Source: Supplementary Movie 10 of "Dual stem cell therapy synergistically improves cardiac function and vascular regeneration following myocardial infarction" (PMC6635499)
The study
The authors test human iPSC-derived cardiomyocytes (hiPSC-CMs) together with a patch of human bone marrow mesenchymal stem cells (hMSCs) in a rat model of myocardial infarction, and use cultured cells to study how factors from hMSCs affect other cells.

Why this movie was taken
It belongs to an in vitro cell-migration assay with three conditions: hiPSC-CMs-GFP alone (Movie 8), with HUVEC (Movie 9) and with hMSCs (this one). The two cell types were plated in the separate wells of a two-well culture insert (2 x 10^4 cells per well); the insert was removed after 36 h, leaving a cell-free gap. Green is GFP, carried by the hiPSC-CMs; grey is transmitted light. The unlabelled cells across the gap are presumably the hMSCs, but no label says so. Single panel. The methods give time-lapse imaging at 3 min intervals, with 48 h of culture after insert removal; the span of this file is not stated. The printed clock is upside down and hard to read. No scale is given.

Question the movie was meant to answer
Do the hiPSC-CMs change position over time when hMSCs share the dish, and if so, how and in which direction?

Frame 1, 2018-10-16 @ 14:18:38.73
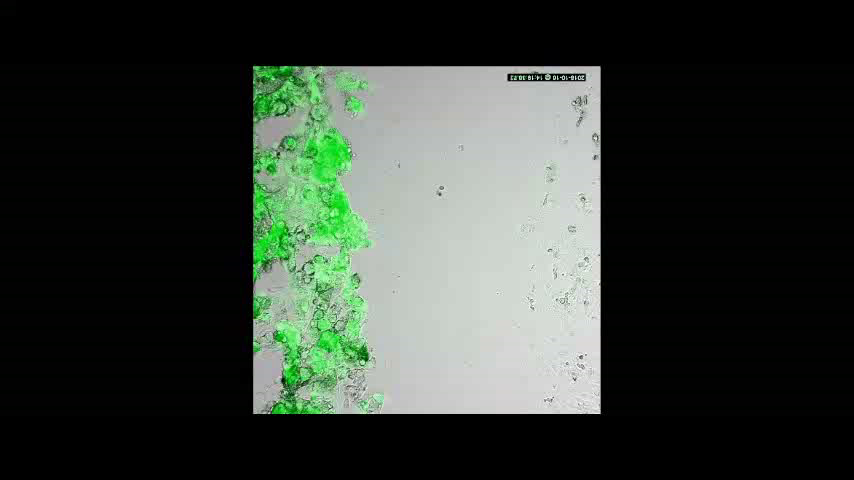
Two human cell populations share one dish, separated by bare substrate where the insert wall stood. The hiPSC-CMs, marked by GFP, are immature heart muscle cells. Such cells typically adhere through cadherin junctions, couple electrically through gap junctions and contract together; cardiomyocytes generally migrate poorly, although immature ones can spread and crawl. The unlabelled cells opposite are presumably hMSCs, which are motile elsewhere and secrete growth factors and chemokines. The assay asks whether their presence makes the cardiomyocytes move, and whether that movement points toward them. Simple spreading into free space would also advance the edge, so the hiPSC-CM-only and HUVEC movies are essential comparisons.

At this starting point the hiPSC-CMs form a crowded, uneven band of sheet and clumps, with holes inside it and a fairly abrupt margin still shaped by the insert. GFP intensity varies, probably through both cell thickness and expression level; the GFP-poor rounded cells among them could be weak expressers, non-myocytes or dying cells. A few lobes and a short projection already extend past the general margin, but one frame cannot show whether they are advancing. The opposite population is sparse, with thin, low-contrast cells, and only scattered small bodies occupy the gap, so the two populations have no visible contact.

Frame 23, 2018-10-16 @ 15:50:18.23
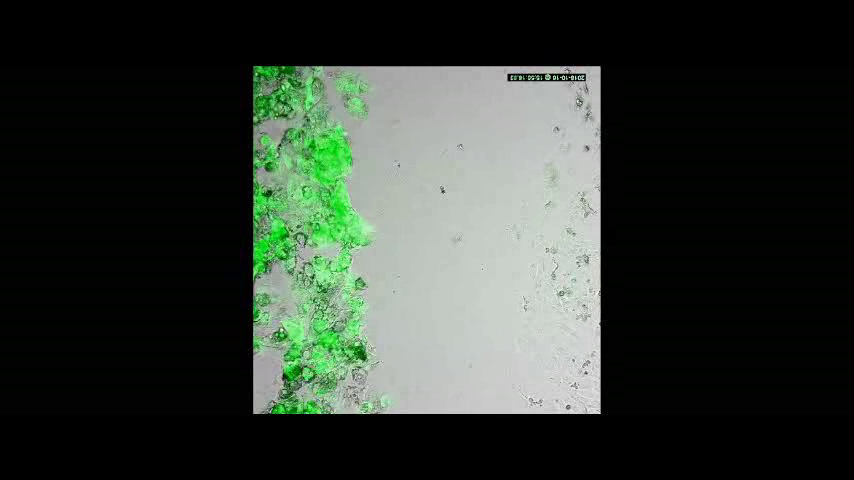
Over about 90 minutes the hiPSC-CM front is changing shape locally and not advancing as a whole: its main clumps and internal holes hold their places, as expected if junctions and adhesion still tie most cells together. At one protruding lobe the edge opens into a thin, frayed fan that reaches slightly farther into the gap, and a lobe farther along the margin also extends a little. This looks like lamellipodial spreading, probably driven by actin polymerisation and new substrate adhesions. A compact GFP-bright cell outside the sheet flattens into a broader, dimmer oval, so its GFP is probably spread through a thinner cell rather than lost.

The presumed hMSCs change more: thin, elongated cells become easier to see, and several at their front lie farther into the gap, consistent with active crawling. The populations remain well separated, so contact cannot explain the cardiomyocyte protrusions. Secreted factors could contribute, but protrusion into open space at a free edge needs no attractant.

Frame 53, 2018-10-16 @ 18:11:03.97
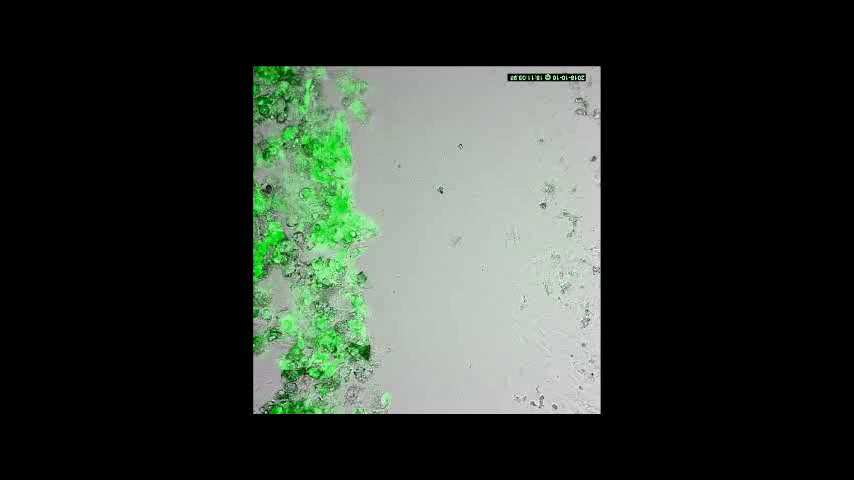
The hiPSC-CMs are now spreading mainly along their own margin rather than crossing the gap. The thick GFP-bright clump at the front loosens into a flatter, more granular patch and lengthens steadily toward the outlying GFP cells, while the notch between it and the protruding lobe fills in and the edge straightens. Cells are probably flattening out of the pile and gaining substrate contact, with junctions holding them to their neighbours. The lobe itself pushes a little farther into the gap within the first hour, then stalls and broadens, so protrusion has not become sustained migration. In the notch just below it, a slender, GFP-faint cell becomes distinct, still joined to the sheet behind, with fine processes at its tip pointing into the gap.

The presumed hMSCs keep rearranging. Most of their foremost cells gain little ground, but one small rounded body ahead of their upper front moves nearly a tenth of the gap's width, probably a crawling cell or a remnant carried by one. The populations are still far apart. Spreading along the edge fits relief of crowding at least as well as attraction toward the hMSCs, without excluding a secreted stimulus to motility.

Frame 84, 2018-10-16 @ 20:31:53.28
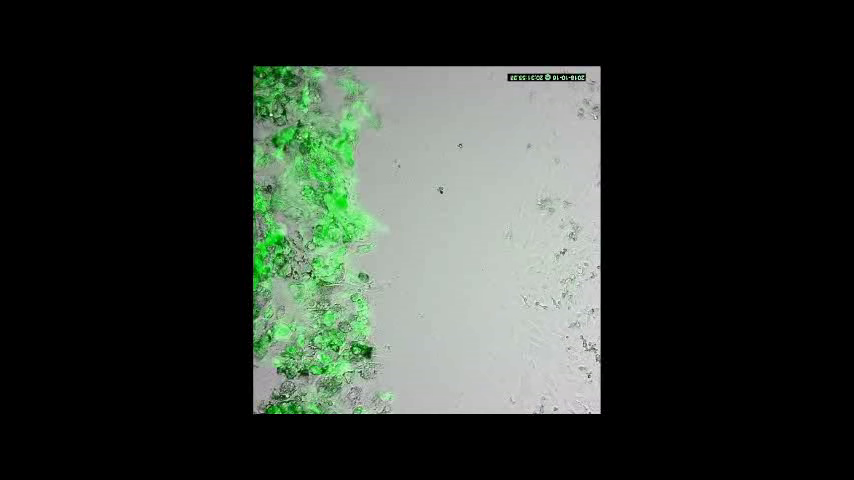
The hiPSC-CM margin is now putting out narrow protrusions into the gap while most of the sheet stays anchored behind it. The stalled lobe resumes extending: within the first 45 minutes its blunt tip sharpens into a thin, GFP-faint point, which then holds with little further gain. This burst and pause suggests fast actin-driven protrusion, limited by slower adhesion formation and by the junctional pull of the cells behind.

In the notch just below the lobe, the slender GFP-positive cell shifts its body outward by about a third of its length. Its tip is ragged and its rear still touches the sheet, so it is probably starting to crawl free against its remaining attachments. Beside a rounded cell lower down, fine GFP-poor processes reach into bare substrate, perhaps from non-myocytes or weak expressers. Farther along, the loosened clump now links with the outlying GFP cells, probably by flattening and forming contacts, and that outlying group also edges outward.

Behind their front, the presumed hMSCs form a denser field of thin, elongated cells, but their leading edge barely advances apart from the single rounded body ahead of it, which keeps moving. Outward hiPSC-CM protrusion thus precedes contact, which permits a secreted cue but does not separate it from free-edge spreading.

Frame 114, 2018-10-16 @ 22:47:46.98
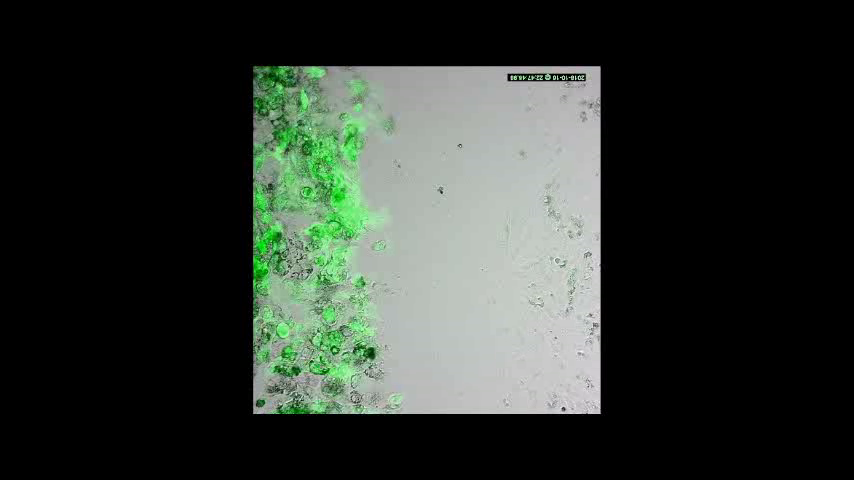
At least one hiPSC-CM now moves as an individual: the slender GFP-positive cell just below the lobe loses its last contact with the sheet within about 40 minutes, moves outward by roughly two-thirds of its length over the interval, then shortens into an oval. It probably loses its cadherin junctions and crawls on new adhesions, pulling in its rear; weak attachment followed by passive drift is less likely, given its gradual, outward path. At the upper margin, the foremost GFP-faint cell of the outlying group also moves steadily outward, as does a GFP-positive cell near the lower end, so dispersal is not confined to one spot. The sheet behind mostly holds. The lobe loses its pointed tip and becomes a broad, blunt fan, suggesting that the protrusion was exploratory.

The foremost presumed hMSC lengthens parallel to the gap with little advance, while bodies behind it regroup into chains. Without contact, the outward movement could be chemotaxis or escape from crowding.

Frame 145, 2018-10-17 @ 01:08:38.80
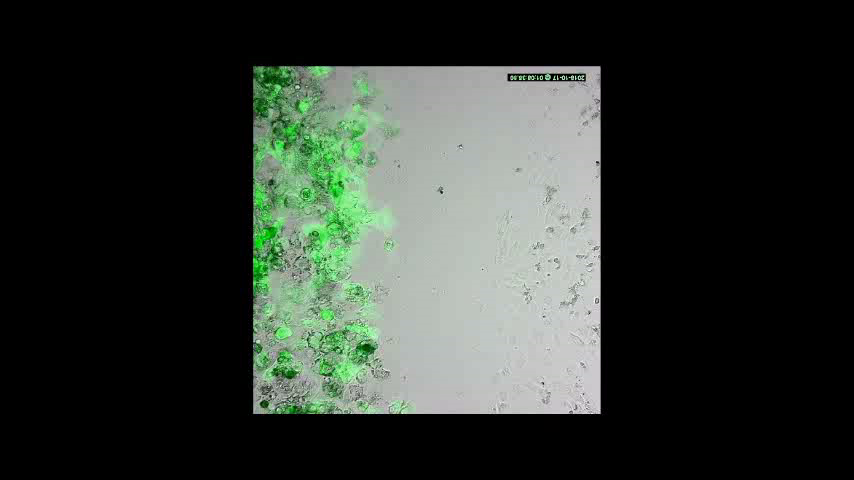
The hiPSC-CM margin keeps loosening, but the detached cell does not sustain its outward run. It gains roughly one cell width, mostly in the first 45 minutes, while turning its long axis along the margin, then nearly stalls and rounds up. It probably lost front-rear polarity or grip on the substrate. A steady attractant gradient would be expected to keep it oriented, so this fits exploratory crawling better, though one cell cannot rule out chemotaxis.

In the second half, the elongated clump above the lobe splits into separate GFP-positive patches and a rounded, GFP-faint cell emerges beside it, suggesting local junction remodelling. The dark rounded cell below the lobe gives way to a broader granular patch, probably by spreading or merging with neighbours. The lobe and the lowermost front cell edge outward again.

Several presumed hMSCs now align beside the foremost one, parallel to the gap, and their front advances slightly. The gap still separates the populations.

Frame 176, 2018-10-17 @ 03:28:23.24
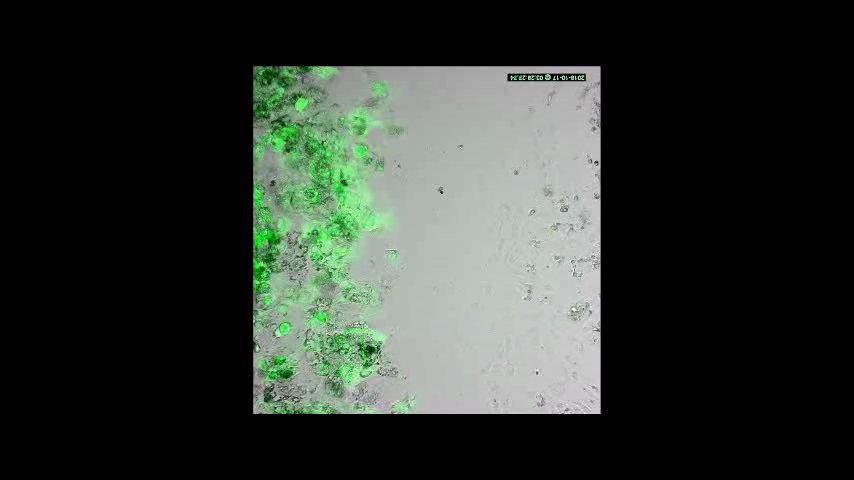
The hiPSC-CM margin now creeps outward at several places at once, with the sheet still anchored behind it. The GFP-positive cell at the upper margin moves steadily outward before slowing near the end, and the clump below it resolves into rounder, better-separated bodies. The GFP-faint cell that emerged beside that clump also shifts outward. The notch above the lobe gradually fills while the lobe tip barely advances, so cells are probably spreading into the space beside it and keeping their neighbours attached. Lower front cells gain a little ground too.

The detached cell stays nearly still for about 45 minutes, then slips slowly along the margin with little outward gain. It is therefore motile but not steering toward the opposite population, which again favours exploratory crawling. Below it, where fine GFP-poor processes had reached out, a GFP-poor cell flattens into an angular shape ahead of the GFP-positive edge, so a non-myocyte or weak expresser is probably crawling out as well.

The presumed hMSCs form a broader array of thin cells at their front with only slight advance; behind it, a loose chain of bodies gathers into a compact aggregate, probably by cell–cell adhesion. The populations have not met.

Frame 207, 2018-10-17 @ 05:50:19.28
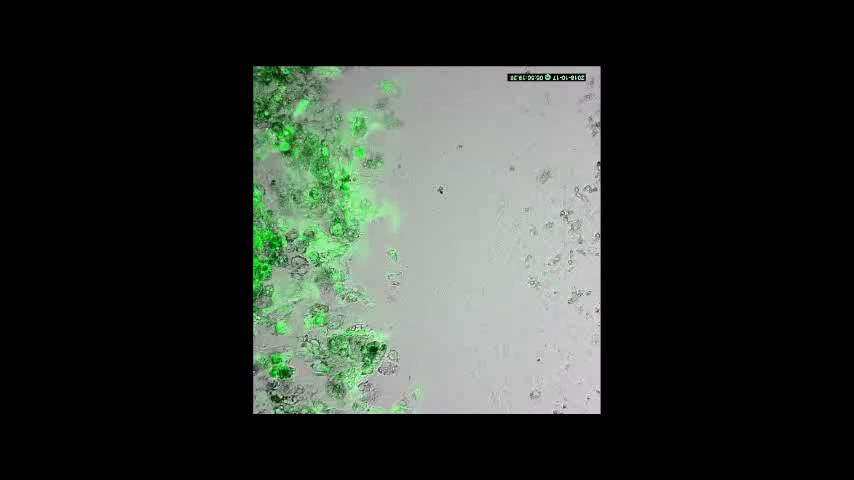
The hiPSC-CMs keep loosening at the margin, but their movements do not share one heading. The upper GFP-positive cell creeps steadily outward, gaining roughly half its width, and a GFP-faint part of the lowermost group also reaches farther out. The lobe instead broadens late and bends along the margin, while the detached cell slips a little along the margin, comes partly back and rounds up with no outward gain. The GFP-poor cell below it moves clear of the sheet until it lies about as far into the gap. A GFP-faint cell beside the upper clump slips along the edge with no outward gain. Such mixed directions suggest local exploration of free substrate more than a strong common gradient.

Inside the sheet, one rounded GFP-bright cell quickly stretches into a rod, probably by re-spreading. Another swells, is flanked by pale blebs about an hour in, then is a single rounded body again; no daughters appear, so cortical stress or early death is likelier than division.

Among the presumed hMSCs, the aggregate loosens over about two hours into a chain, so any adhesion holding it was weak. Their front makes no clear advance, and the gap remains open.

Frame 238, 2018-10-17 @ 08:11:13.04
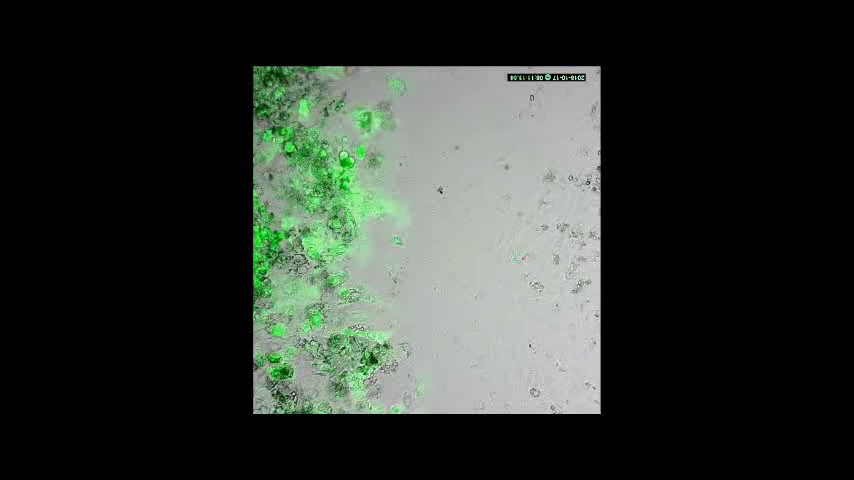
The hiPSC-CM front makes a modest net outward gain while cells behind it change shape. The upper GFP-positive cell creeps outward by roughly half its width, and the lobe withdraws the part bent along the margin and redirects its tip into the gap, probably through a new dominant lamellipodium. Below it, GFP-faint processes fan outward. The detached cell stays put for about 90 minutes, then slips toward the lobe with slight outward gain, so its heading remains unsteady.

Near the upper clump, beside a rounded GFP-bright cell, an elongated outline gives way within about 10 minutes to a compact GFP-bright cell with a pale bulge. The bulge swells into a rounded body and a second appears on its flank. Contraction with pressure-driven blebbing, perhaps early death, fits better than division, given the unequal GFP. The earlier rod-shaped cell shortens again, so its spreading was not lasting.

One foremost presumed hMSC body advances steadily, but the populations remain apart. The more outward hiPSC-CM movement permits attraction but does not distinguish it from free-edge spreading.

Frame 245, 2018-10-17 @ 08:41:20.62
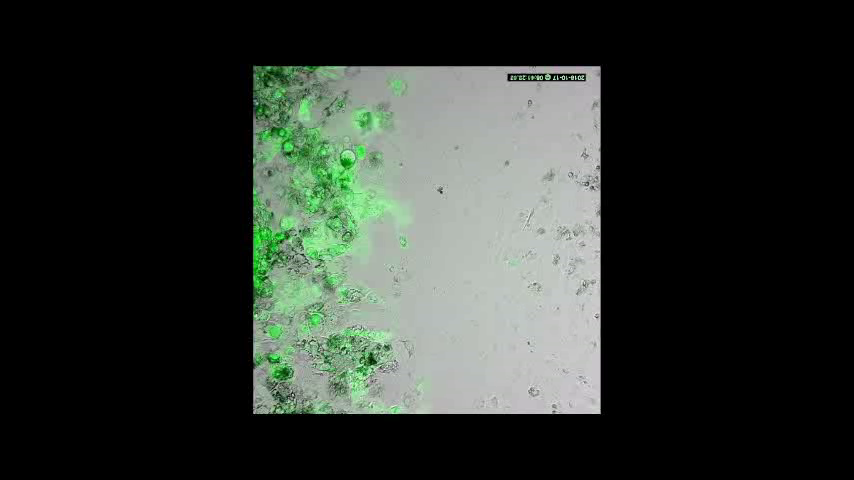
The hiPSC-CM front mostly holds over this half hour, so lobe protrusion is still intermittent, while single cells change. The compact GFP-bright cell and its pale bulges merge into one smooth outline within about five minutes, which then swells a little more over the next 15 minutes or so into a sphere, with GFP dense on one side and faint in a cap. This supports blebbing of one cell over division. Its membrane has probably lifted away from the actin cortex as the cell swelled; the retained GFP argues against complete rupture, but not against early death. Below the lobe, a small, sharply outlined round body emerges in the second half, perhaps another bleb or a rounding cell.

The detached cell crawls outward by about half its width in the first 15 minutes, then turns along the margin and stalls, repeating its earlier unsteady steering.

At the opposite front, a presumed hMSC gathers into a thin, straight spindle, probably by retracting its spread edges. The gap remains open.

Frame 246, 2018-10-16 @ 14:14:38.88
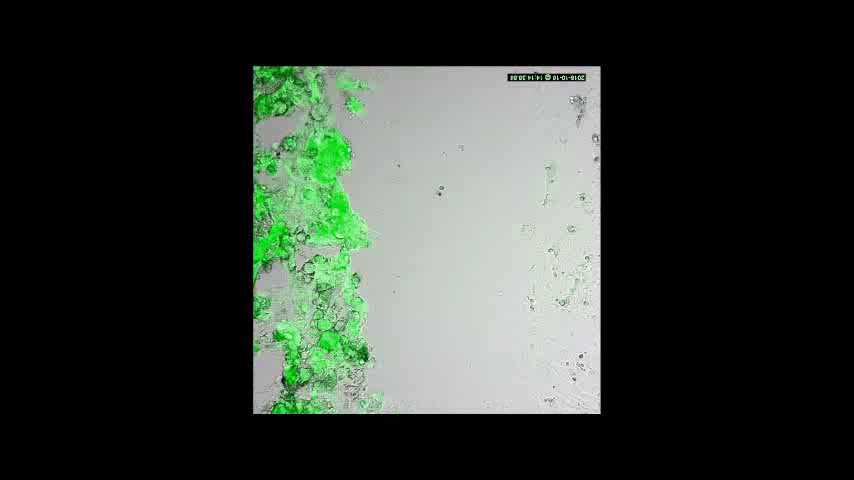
The cells have not reversed: the clock has jumped back to the start of the recording, four minutes before my first note, so the movie is looping. Nothing here is a new event, but start and end can now be compared directly.

Over about 18 hours the hiPSC-CMs cross roughly a quarter of the gap along much of their margin. The presumed hMSC front moves unevenly toward them, almost not at all at one level and by a similar distance at others, although its thin cells make the edge uncertain; the two populations never meet. A small dark body in the gap keeps its place, so drift of the field does not explain the advance. The compact GFP-bright clump and lobe seen here end as patchier cells, thin sheets and a few separate outliers, probably through flattening, junction loosening and crawling; weaker GFP may partly reflect focus or bleaching. Each short step looked small, but most of the gain accumulated after the first six hours, once the margin had loosened.

The hiPSC-CMs thus move toward the opposite population, but that is also their only large open space. Whether hMSCs add to it needs the cultures without them, in Movies 8 and 9.

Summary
The hiPSC-CMs form a crowded GFP-positive sheet with a free edge, facing presumed hMSCs across bare substrate. Their advance probably combines flattening of piled-up cells, actin-driven protrusion, new adhesions and loosening of cadherin junctions, though none of these molecules is labelled. At 14:18 on 16 October the cells are clumped, with holes between them. By 20:31 the main clump has loosened, some holes have begun to fill, narrow processes reach into the gap and one slender GFP-positive cell is working its way out below the lobe. It comes free before 21:15, moves outward until about midnight, almost stalls by 01:08 on 17 October, and later wanders along the edge. Between 03:28 and 08:11 the margin creeps outward at several places, with pauses and changes of heading, and the central lobe becomes a thin sheet. Over 18 hours the front crosses roughly a quarter of the original gap, most of it after the first six hours. The presumed hMSC front advances unevenly, by a similar distance at some levels and very little at others, and the populations never meet. Signalling from the hMSCs is possible but cannot be seen here.

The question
The movie partly answers it. The hiPSC-CMs do change position: the frames at 14:18 and 08:11 show their margin farther into the gap at upper, central and lower levels, while a small dark body in the gap keeps its place. The net direction is toward the presumed hMSCs, by sheet spreading, intermittent protrusion and a few individual cells. Individual headings are unsteady, as the detached cell shows between 22:47 and 08:41, and cells also spread into holes within the sheet.

The companion movies help, but run only about nine hours. Alone (Movie 8), the GFP-positive margin makes no net advance. With HUVEC (Movie 9) it gains about 7% of the gap, against about 10% here at a similar time. A second population therefore goes with more advance, but one field each shows little difference between hMSCs and HUVEC. The field in Movie 8 is also sparser and less piled up, so crowding could explain part of the contrast. Chemotaxis is plausible, since hiPSC-CMs migrate toward infarct homogenate in transwells (PMC13593649), but showing that hMSCs steer these cells needs matched density, tracking and replicates.

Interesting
First, GFP-poor cells may help lead the edge. Processes beside a rounded cell below the lobe (20:31) are followed by a flat, GFP-poor cell ahead of the margin, clear of the sheet by 05:50, and GFP-poor spindles also precede the margin in Movie 9. I am fairly sure of the movement, but unsure of their identity: non-myocytes or weak expressers. Troponin T and vimentin staining after imaging, or purified cardiomyocytes, would test this.

Second, the detached cell moves outward in bursts, then rounds up or turns along the margin (22:47 to 08:41). This suggests unstable polarity without a strong gradient. I am confident of the path but less so of the cause, with only one cell. Tracking many cells in a controlled gradient of hMSC-conditioned medium, against uniform medium, would separate chemotaxis from faster random crawling.

Third, a GFP-bright cell blebs into a smooth sphere with GFP dense on one side (08:11 to 08:41). It could be dying or detaching its membrane from the cortex; I favour early death, with moderate confidence. Annexin V, propidium iodide and a caspase reporter would test this, and could show whether hMSCs change survival at the edge.

